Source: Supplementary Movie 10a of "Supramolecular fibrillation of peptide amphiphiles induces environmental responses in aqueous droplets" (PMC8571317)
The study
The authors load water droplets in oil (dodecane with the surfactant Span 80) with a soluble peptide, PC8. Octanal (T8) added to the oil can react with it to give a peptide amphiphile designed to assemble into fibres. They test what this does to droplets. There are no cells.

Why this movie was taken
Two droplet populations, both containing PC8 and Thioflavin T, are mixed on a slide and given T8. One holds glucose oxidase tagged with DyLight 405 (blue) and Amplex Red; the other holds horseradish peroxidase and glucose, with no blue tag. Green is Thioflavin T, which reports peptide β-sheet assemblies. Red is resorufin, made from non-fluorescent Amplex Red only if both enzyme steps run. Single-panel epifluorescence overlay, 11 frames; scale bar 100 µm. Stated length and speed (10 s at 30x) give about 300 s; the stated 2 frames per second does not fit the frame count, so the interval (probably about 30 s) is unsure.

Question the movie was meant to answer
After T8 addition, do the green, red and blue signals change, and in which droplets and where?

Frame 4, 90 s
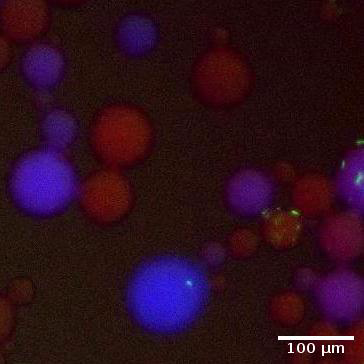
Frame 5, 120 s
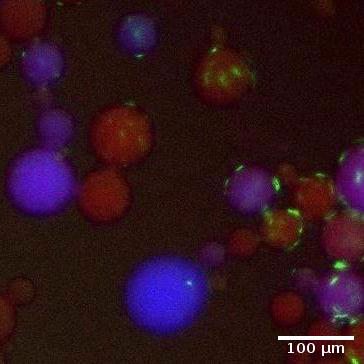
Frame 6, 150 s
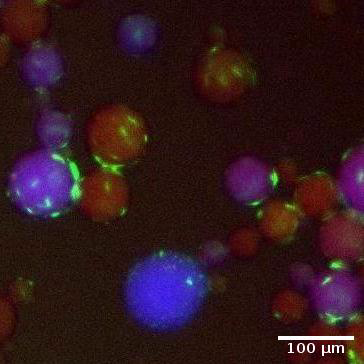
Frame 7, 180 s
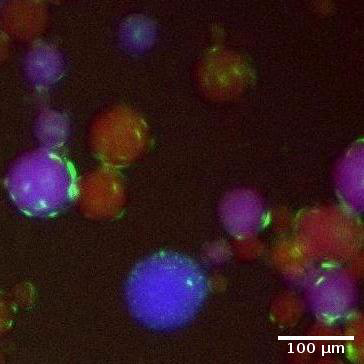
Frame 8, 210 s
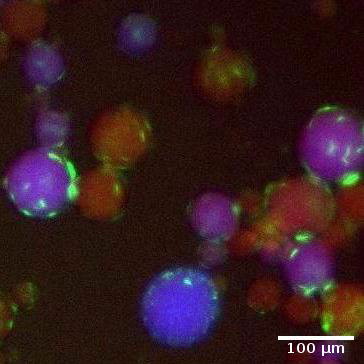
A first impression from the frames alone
An isolated tagged droplet assembles peptide early but stays poor in resorufin. In the frames, this droplet gains clumps and diffuse Thioflavin T signal by 120 s, yet still shows little resorufin at 300 s, unlike tagged droplets near peroxidase neighbours. The isolated untagged droplet gained resorufin within 30-60 s. Inference: assembly alone is not enough for a droplet to fill. Precursors may travel far through oil to reach peroxidase, while more polar resorufin returns only over short distances. The two directions of exchange would then have different ranges.

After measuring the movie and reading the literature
Lone droplet reddens late and only partly catches up
One small, isolated droplet gains the red product later than most of its neighbours and ends among the reddening droplets with least of it, but the product clearly does reach it, so the movie does not show that the product travels only short distances.

The first reader saw an isolated glucose-oxidase droplet that assembled peptide by 120 s yet stayed poor in resorufin, and proposed that inputs travel far through oil while resorufin travels only short distances.

Tests that would settle this could not be run: partitioning of Amplex Red and resorufin, raw channels, and many isolated droplets. What can be tested is size correction, and its result is mixed. Dividing red by radius, the droplet is the lowest of six tagged droplets in 18 of 18 analysis settings. Dividing by its own blue signal, which shares path and focus, it is lowest in 6, second in 6 and third in 6. So it is relatively poor in red, but how poor depends on the correction. The overlay exaggerates it: the droplet is small and green lies over blue. The authors' own 300 s panel shows it purple.

It is not empty. Red rises by 15-25 counts in every setting, beginning before visible Thioflavin T, which appears at 120 s in the same frame as in its untagged neighbour.

The firm finding is a lag. At 90-120 s the two tagged droplets that begin far from measured peroxidase droplets (about 58-67 um) have red/blue of 0.05-0.16, against 0.21-0.38 for the four nearer ones. In the companion movie the one isolated tagged droplet is the lowest of five in early size-scaled rise, yet it reddens before bundles are seen. Its end level cannot be compared because red saturates.

Does the lag require two ranges? No. Resorufin forms only after inputs reach peroxidase, so tagged droplets should redden later even at equal range (inference). Against its untagged neighbour, the droplet's red per radius climbs from 0.20 at 60 s to 0.77 at the end, across about 67 um. This speaks against a very short range. It does not reach 1, flattens after about 240 s, and contacting droplets fade late, so full catch-up is not shown and a milder difference in range is not excluded. Few nearby donors would explain the shortfall equally well. Cause and route are untested.

The source states that contact gives faster and stronger red than distance and plots it for peroxidase droplets (Supplementary Fig. 12c). It also reports resorufin entering glucose-oxidase droplets. Spacing-dependent, diffusion-limited resorufin exchange is established in another oil (PMC4735829). What is left as new is the same lag on the glucose-oxidase side, one droplet in each of two movies plus one large droplet here. It is expected, so interest is low.

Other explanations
1. Different ranges for inputs and resorufin (first reader). For: UNT reddens by 30 s, TOP lags, and TOP ends at 0.58-0.85 of UNT by radius and does not reach it. Against: resorufin forms only after inputs reach peroxidase, so a delay in tagged droplets is expected at equal range; the rise across about 67 um occurs in 18 of 18 settings. Not excluded; 8%.
2. Size and colour illusion alone. For: by red/blue TOP is second or third lowest in 12 of 18 settings; UL1, same radius, has similar end red/blue without bleed correction. Against: lag of about twofold or more against equal-sized UL1 (0.05-0.16 vs 0.25-0.28) and lowest by radius in 18 of 18. Does not explain the lag.
3. ThT bleed creates TOP's red. For: at bleed 0.2 TOP's end red/blue falls to 0.17-0.24 (settings printed) and it ranks lowest more often. Against: red rises before green; measured bleed is -0.03 to 0.14; a rise of 15 counts remains at the strictest setting. Explains a part only.
4. Assembly drives filling. Against: red precedes visible ThT in all 9 droplets traced in a check and in Movie 10b; but the source attributes early red to unresolved nanofibres, which these movies cannot test.
5. Late fading (bleaching, over-oxidation, redistribution) narrows the end differences. Seen, cause untested.

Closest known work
- PMC8571317 (source; opened): nearest for the phenomenon. Same contact-versus-distant effect, plotted for HRP droplets. Left over: the same lag in a GOx droplet (1 here, 1 in Movie 10b).
- PMC4735829 (passages opened): nearest for mechanism. Resorufin exchange between water droplets in oil is diffusion-limited and slows with spacing. Differs: fluorinated oil, ordered equal droplets, hours, no fibres or enzymes.
- PMC6778136 (passages opened): about 50% of resorufin transferred between droplets in 30 min with a PEG-PFPE2 surfactant. No distance series.
- PMC12865034 (passages opened): small-product transfer in polydisperse droplets; growth biosensors.
- PMC12934255 (not opened; search opening): GOx/HRP in peptide-fibre droplets, both enzymes together.

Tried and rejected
- My first draft said TOP ends within the range of other droplets and nearly catches up. The 18-setting check went against this for red/radius (lowest in 18 of 18); narrowed.
- My first draft called the isolated Movie 10b droplet on a par with a clustered one; it is in fact the lowest of 5 tagged at both times quoted. Narrowed.
- First tracking: HRPb drifted onto a tagged droplet; redone.
- A check output was cut off; a check repeats it in full.
- Movie 10b red saturates against brightfield, so only early frames are used and end levels are not compared.
- Regression on distance not attempted: 6 tagged droplets, sizes and moving contacts confounded.

